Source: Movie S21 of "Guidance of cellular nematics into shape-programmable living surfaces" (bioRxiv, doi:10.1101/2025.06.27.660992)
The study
The authors grow confluent single layers of NIH/3T3 mouse fibroblasts on adhesive fibronectin patterns surrounded by a cell-repellent coating. The elongated cells align with their neighbours; points where this alignment breaks down are called topological defects. The authors measure forces in the layers, then release them from the substrate with collagenase, which digests the extracellular matrix, and film them.

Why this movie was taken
In other experiments the pattern dictates where defects form. Here the layers have the same elliptical outline, but their defects arose spontaneously at random positions. Phase contrast only, no fluorescent marker. Four panels show four layers, each with a white inset mapping its defects: blue dot with one tail, +1/2 defect; red dot with three arms, -1/2 defect. The insets read two blue defects in three panels, and four blue plus two red at bottom left. Blebbistatin, which lowers contractility, is used before release in related experiments; its use here is not stated. The printed clock runs from 0 to 18 min; what 0 marks is not stated. Scale bar 250 µm.

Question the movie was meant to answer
How does each layer behave over time, and how do layers of the same outline but different defect arrangements compare?

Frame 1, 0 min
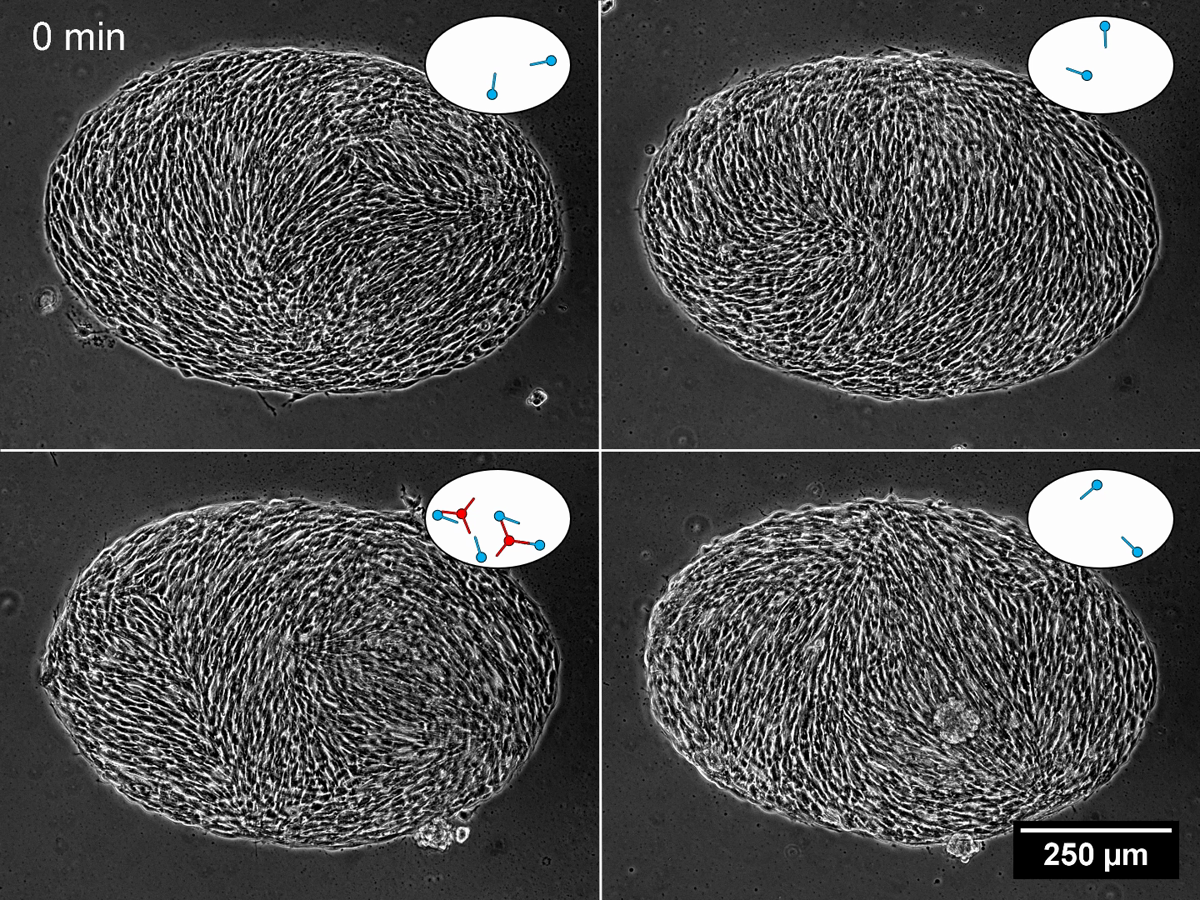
Each ellipse is a confluent layer of NIH/3T3 fibroblasts, held in tension between its own contractility and its grip on the substrate. In fibroblasts generally, actomyosin bundles pull along the cell's long axis, integrins pass that pull to the fibronectin, and cell contacts and matrix carry it between neighbours. Cell alignment should therefore set the local direction of tension, and defects, where directions conflict, should be where stress becomes uneven. Collagenase digests matrix anchorage; once the substrate no longer balances the pull, the stored stress can deform the sheet. The test is whether each sheet's deformation follows its own defect map, since the outline is shared.

All four layers still look anchored: cells are elongated and spread, and they fill the ellipse to a smooth margin with no visible gap or fold. Many edge cells lie along the boundary. That alignment would require a net charge of +1, and every map supplies it: two +1/2 defects, or four +1/2 offset by two -1/2. In the six-defect layer, blocks of cells with different orientations meet over short distances, whereas the two-defect layers show broader, smoothly curving streams. The rounded clump on one two-defect layer is probably loosely attached or dying cells.

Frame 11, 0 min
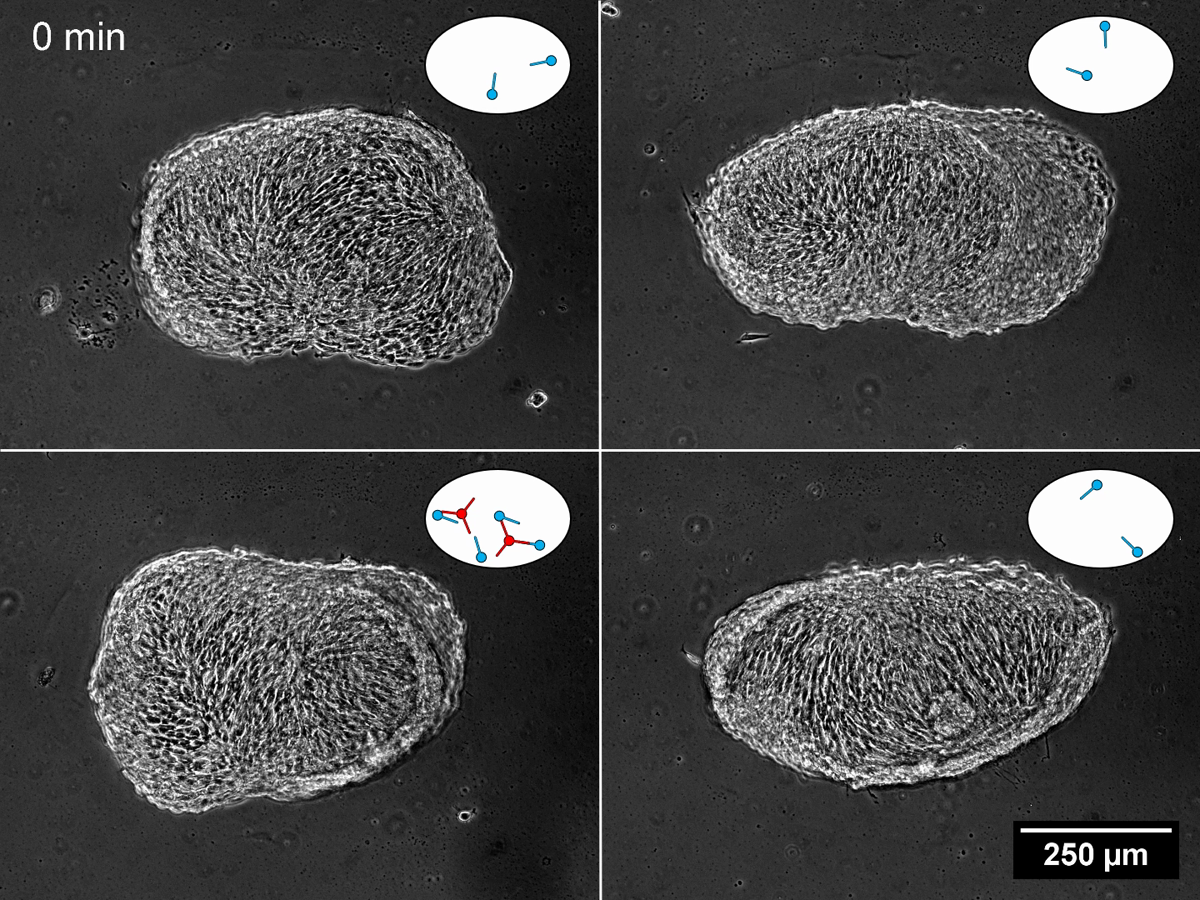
All four layers have lost much of their grip on the substrate and are contracting as intact sheets. Because this takes about a minute, it is probably mostly stored actomyosin tension unloading, too fast for migration or growth. Each sheet's projected area falls by nearly half. The margins pull in first, then thicken into bright rims whose blurred texture suggests that edge cells are shortening, piling up or curling out of focus. Interior cells keep their neighbours and much of their alignment, so cell contacts and remaining matrix still carry load.

Release is uneven. One end of the six-defect sheet is first drawn to a point at a small anchored spot, then lets go and leaves a dark remnant there. The receding lower flank of the upper-left sheet uncovers a speckled patch, perhaps undigested matrix or cell fragments.

The sheets already differ. Two of the two-defect layers narrow more across the ellipse than along it, roughly a third versus a fifth, consistent with many interior cells pointing that way. The third, upper left, develops a notch near its lower +1/2 defect, while the six-defect layer shrinks similarly on both axes and gains a waist. Uneven detachment could also produce these asymmetries. The rounded clump and the interior cells around it hardly move, so its attachment is not yet tested.

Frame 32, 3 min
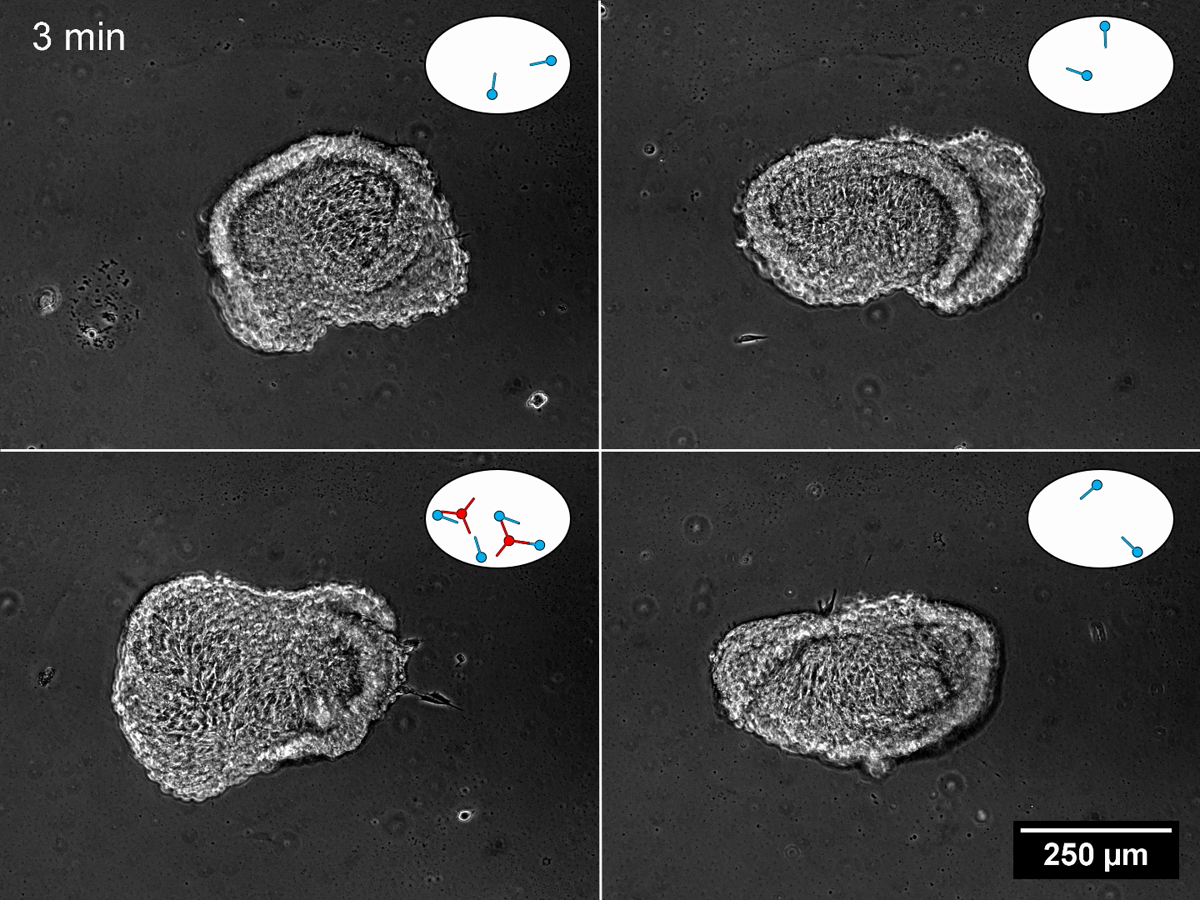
The sheets keep contracting as coherent tissues, but flat shrinkage is giving way to bending. Each loses roughly a fifth to a third of its length and somewhat less of its width, reversing the earlier narrowing of two sheets, so that early bias does not simply predict the shape. The rims broaden inward as interior texture blurs, probably because edges curl or cells stack; projected area therefore overstates true shortening.

In the two-defect layer with a central +1/2 defect, a shallow boundary sharpens into a curved fold separating off one end. The fold arches around the defect's head, where cells would be expected to curve, so mismatched contraction there is plausible. The six-defect sheet forms a smaller arched fold at the end carrying one of its +1/2 defects, again around the head side, which fits the same idea. Yet the lower notch of the centrally marked sheet has no mapped defect beside it, which weakens a general link between notches and defects.

Adhesion also matters: the pointed end of the lower-right, clump-bearing sheet holds for over a minute, then abruptly recoils and rounds, and the clump moves with the tissue, so it is attached. The six-defect sheet trails strands from its folded end, probably residual attachments.

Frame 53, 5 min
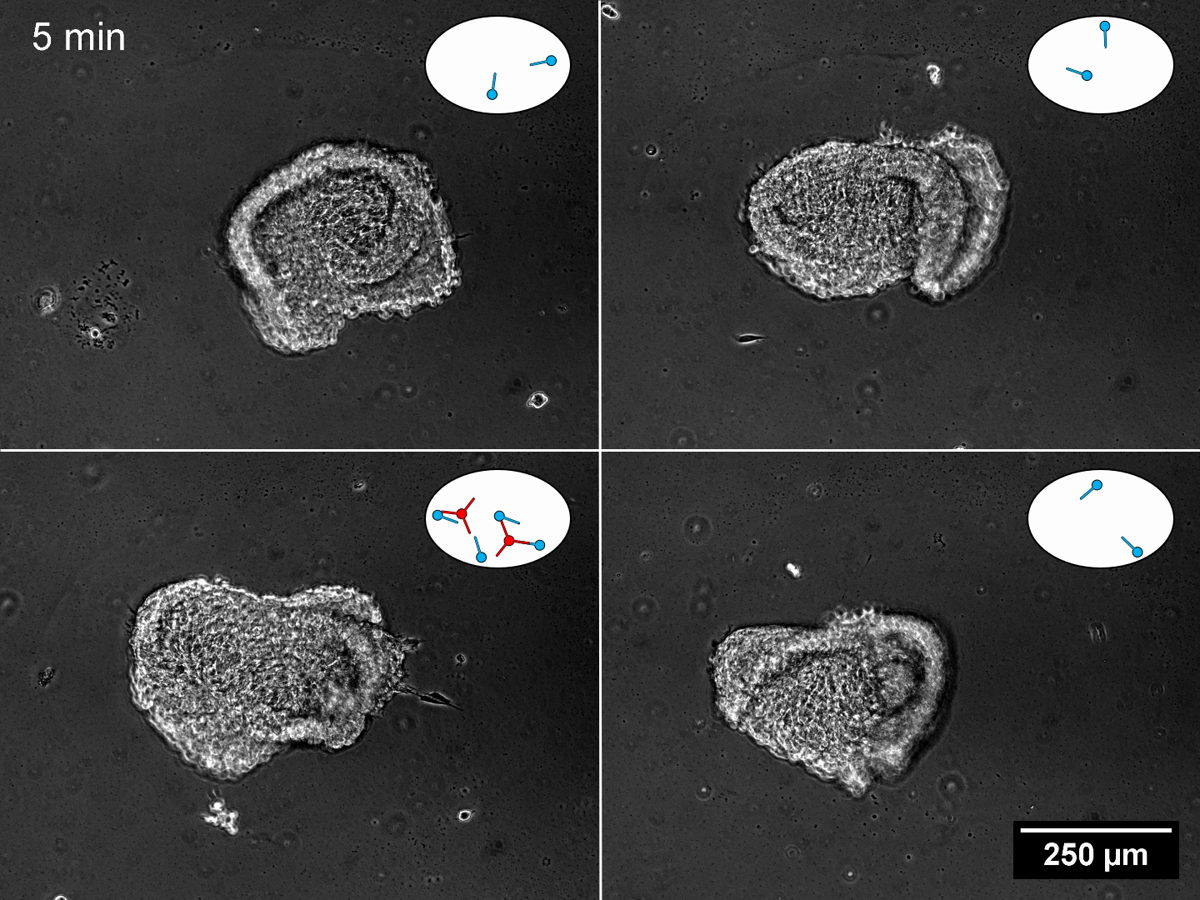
The sheets are now deforming more by bending than by shrinking, and at a slower pace. The three two-defect sheets lose roughly a tenth to a sixth of their length with little loss of width. Continued movement over minutes, after the fast initial recoil, suggests that myosin is still shortening the cells, though slow viscous relaxation or late detachment would look similar.

The change is local. In the sheet with a central +1/2 defect, the separated end draws in against the main body and the fold deepens, as if hinged there. In the lower-right sheet, the end nearest its lower +1/2 defect rolls inward while the opposite end hardly moves, turning an ellipse into a wedge; this fits a defect-guided bend, but residual adhesion at the still end could also produce it.

The six-defect sheet keeps its waist and contracts modestly on both axes. Its interior cells lose their streaked look, probably by shortening or tilting. Strands still tether one end, which complicates the comparison.

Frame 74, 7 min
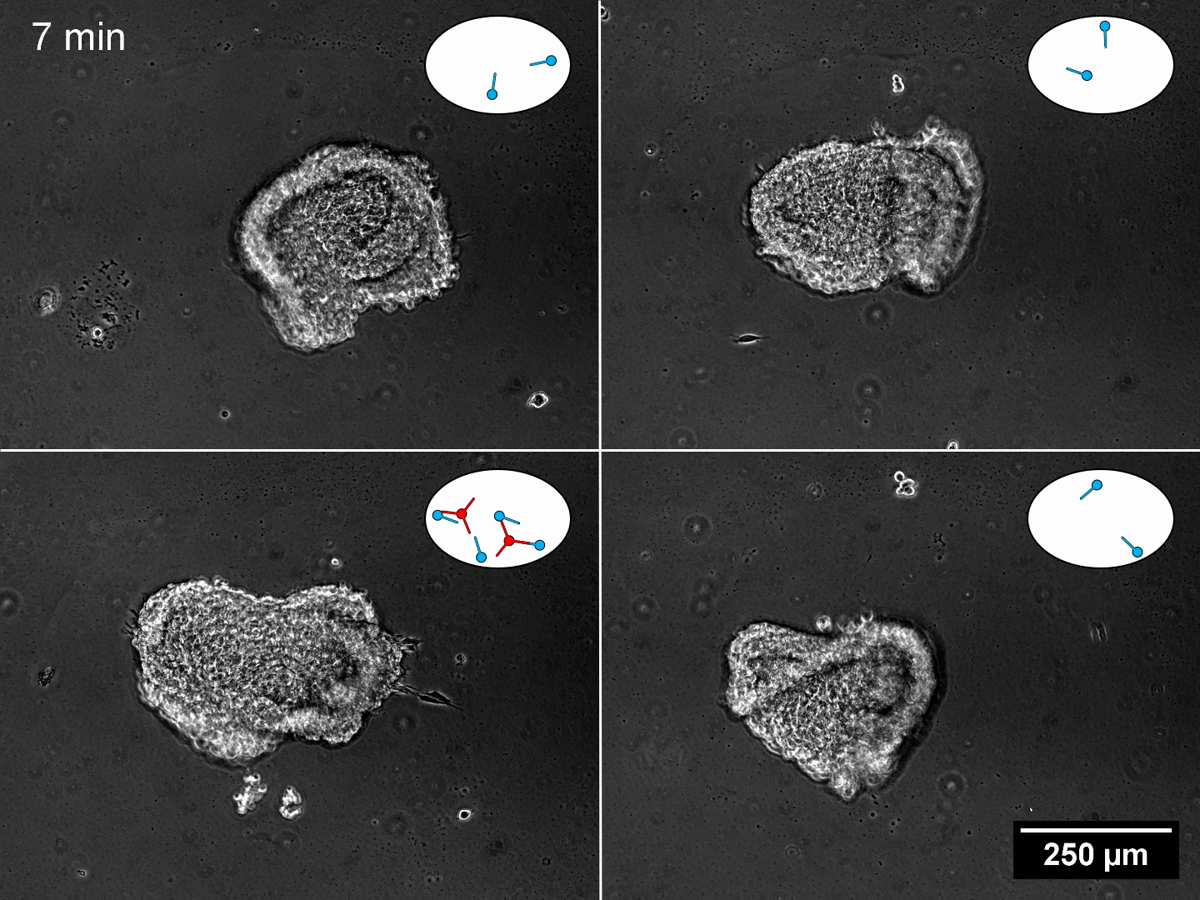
The sheets now mostly fold rather than shrink, each at its own place and pace. In the sheet with a central +1/2 defect, the separated end draws in by some 40 µm while the convex edge of the fold beside it moves only about 10 µm. The crescent of tissue beyond the fold is therefore narrowing as it slips behind the fold, and the blurred, probably doubled zone widens into the body by about 35 µm; the body's far end moves less than 10 µm. Phase contrast cannot tell whether the end passes over or under its neighbour. The fold's convex edge stays arched, so guidance by the defect remains possible.

In the lower-right sheet, the previously quiet end draws in, its upper margin dips inward, and a crease now runs toward it from the rolled end. Late loss of adhesion there, or tension transmitted along the crease, could explain this; the wedge was not a fixed outcome of the lower defect.

The upper-left sheet contracts from one side: its flank and corner lobe move in by 20–25 µm while the opposite flank, where a thin fibre still runs to the substrate, stays almost fixed. Uneven residual anchorage is a likely reason. The six-defect sheet keeps its waist and tethering strands, but its lower margin draws in by about 40 µm and thickens into a blurred rim, so this edge is probably curling too.

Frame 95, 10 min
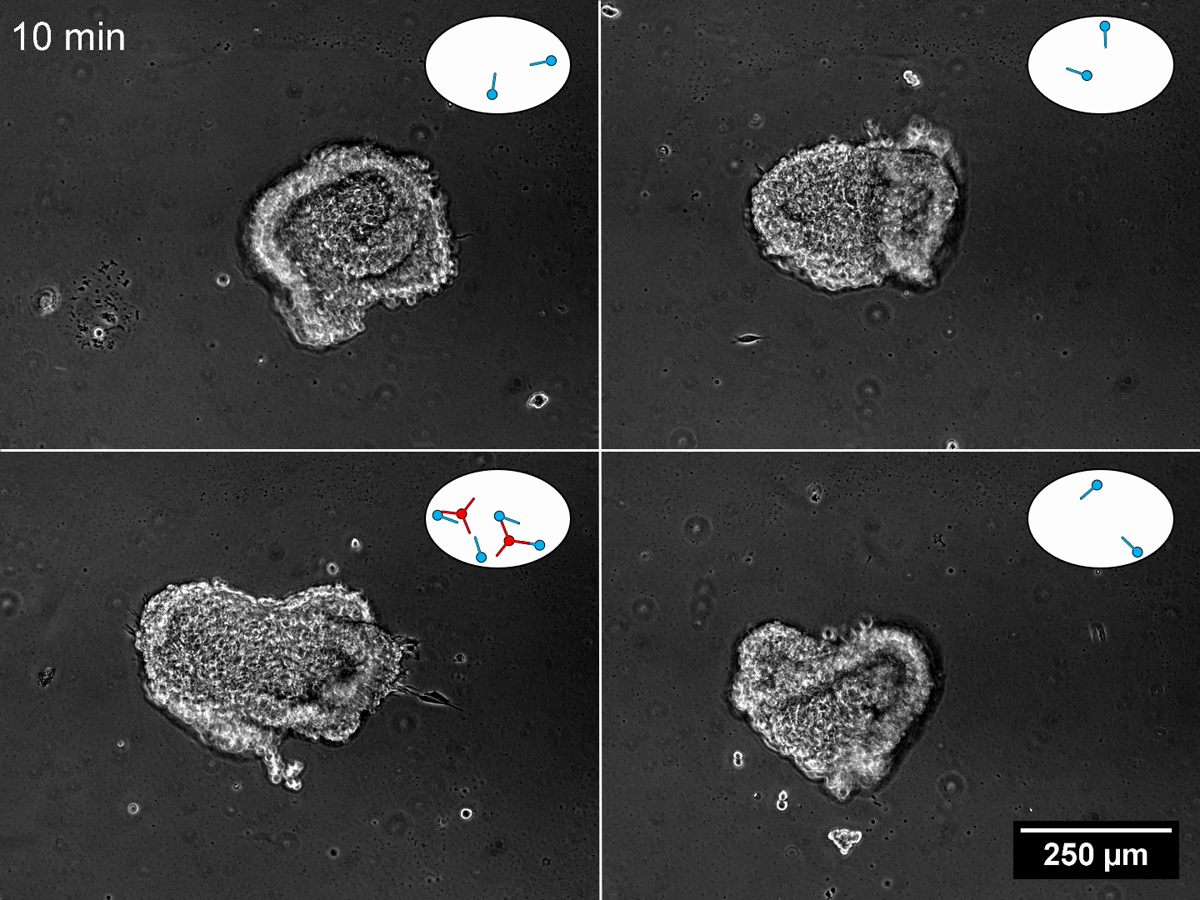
Folding continues while overall shrinkage slows, suggesting that contraction is approaching balance with the resistance of compressed cells and matrix. Projected area still falls by about a tenth in the lower-right sheet and in the sheet with a central +1/2 defect, but by only a few percent in the other two. In the centrally marked sheet, most of the crescent beyond the fold disappears, leaving a blurred remnant at one side. Its outer margin moves inward by some 30 µm and the doubled zone widens into the body by about 20 µm, while the body's far end stays put. The end is therefore being packed against the body rather than sliding as one piece, though whether it lies above or beneath cannot be seen.

In the lower-right sheet, the quiet end gradually rounds into a lobe and the dip between lobes sharpens, giving a heart shape. The dip lies roughly where the upper +1/2 defect was mapped, which hints at defect guidance, but cells cannot be traced back through the folding.

The upper-left sheet draws in by some 15–20 µm along one flank while the other holds. The six-defect sheet keeps its waist and strands and draws its lower margin in by a further 10–20 µm; it still folds less deeply than the others, and the tether may contribute. Loose cell clusters stick to its lower margin, so at least that edge remains adhesive.

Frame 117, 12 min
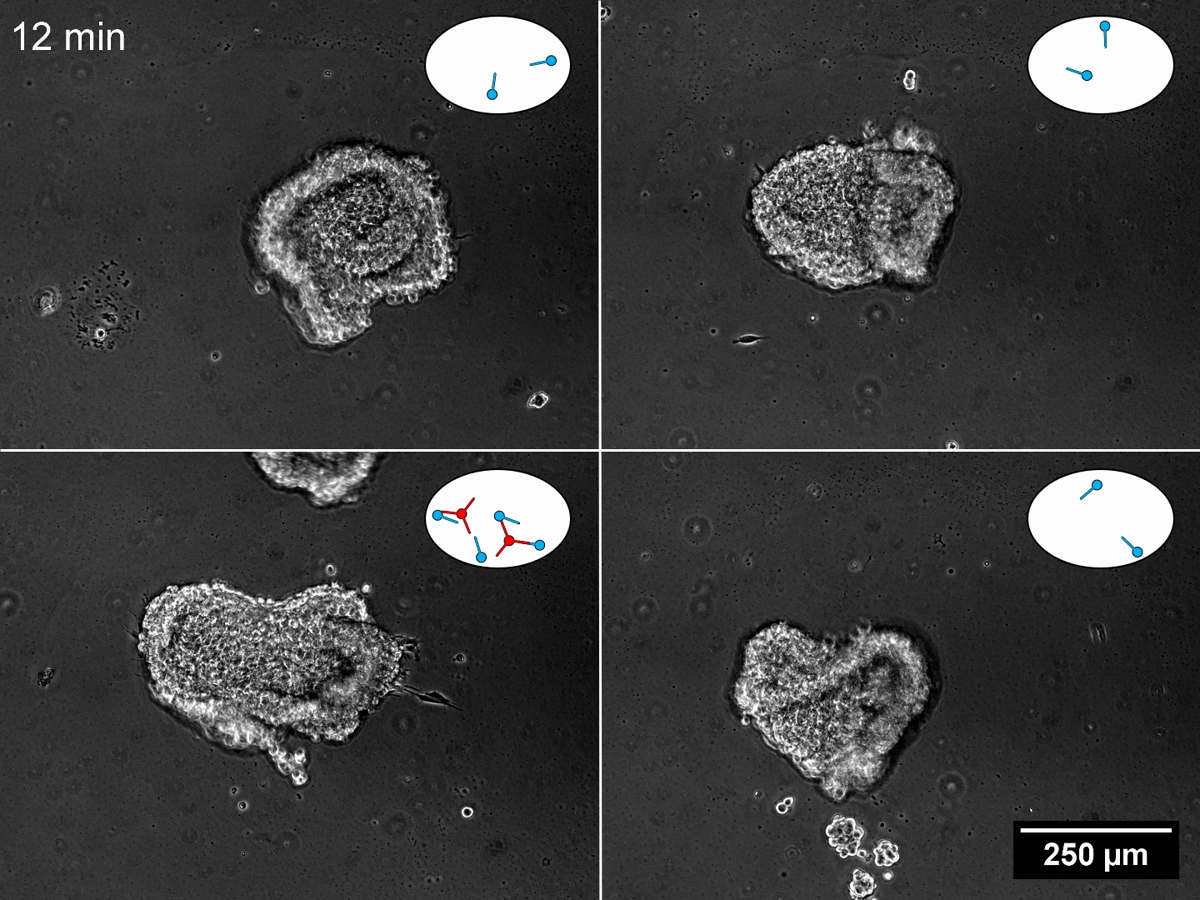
The sheets are now close to mechanical balance, and the slow motion that remains is mostly folds settling. In the sheet with a central +1/2 defect, the doubled zone widens into the body by a further 15–20 µm, while the outer margin moves less than 10 µm. The crescent beyond the fold has now almost gone, so the fold's own edge forms the outline; this explains why the margin has stopped without any reversal in how the tissue moves. Residual contraction is probably still closing the fold. The heart-shaped sheet keeps its dip and crease and draws in only slightly along one side, and the upper-left sheet draws one flank in by 10–15 µm.

The six-defect sheet keeps its waist, and its less tethered end pulls in a little toward the strands. A neighbouring tissue drifts in and out of view beside it, apparently fully detached and carried by fluid, while this sheet stays put. Its visible strands are better evidence of residual anchorage than its immobility, and they mean that its weaker folding cannot be credited to its defects alone. Most loose cells passing its upper margin do not stay, whereas the cluster on its lower margin does, so its stickiness is probably local.

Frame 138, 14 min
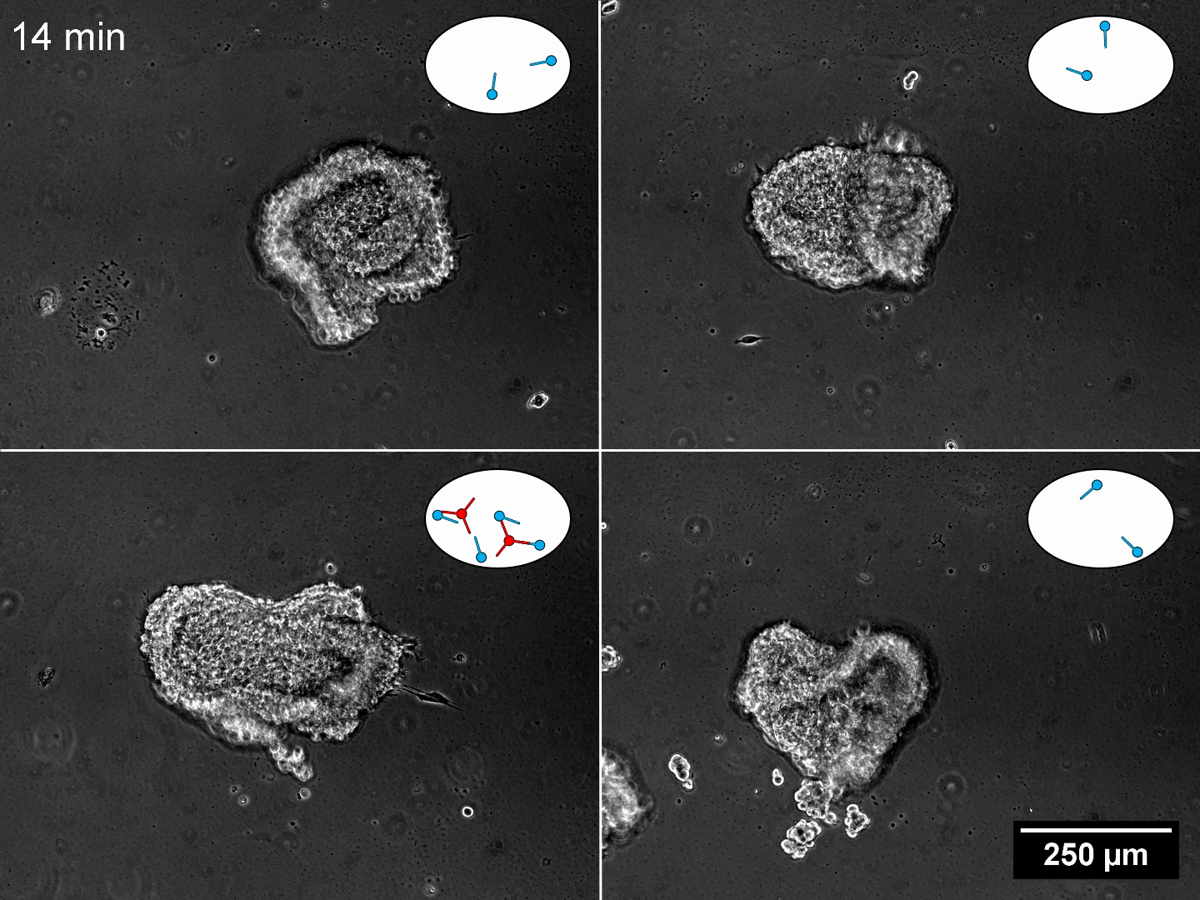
The sheets now hold nearly steady shapes, as expected if residual cell contraction is almost balanced by the resistance of compressed cells and folded matrix. The upper-left sheet draws in one flank by roughly 10 µm, and the fold in the sheet with a central +1/2 defect settles by a similarly small amount. The heart-shaped sheet keeps its lobes and dip; its crease blurs into mottled texture while the outline stays the same, so a change of height or focus is more likely than refolding. The six-defect sheet keeps its waist and strands, with no new fold forming at its mapped defects, and draws its lower margin in by another 5–15 µm.

Loose cell clusters drift up to the heart's tip and remain there, perhaps adhering to exposed cells or matrix, though they may simply have lodged. Another tissue drifts past while the heart, with no visible tether, stays put, so staying put alone does not show that a sheet is anchored.

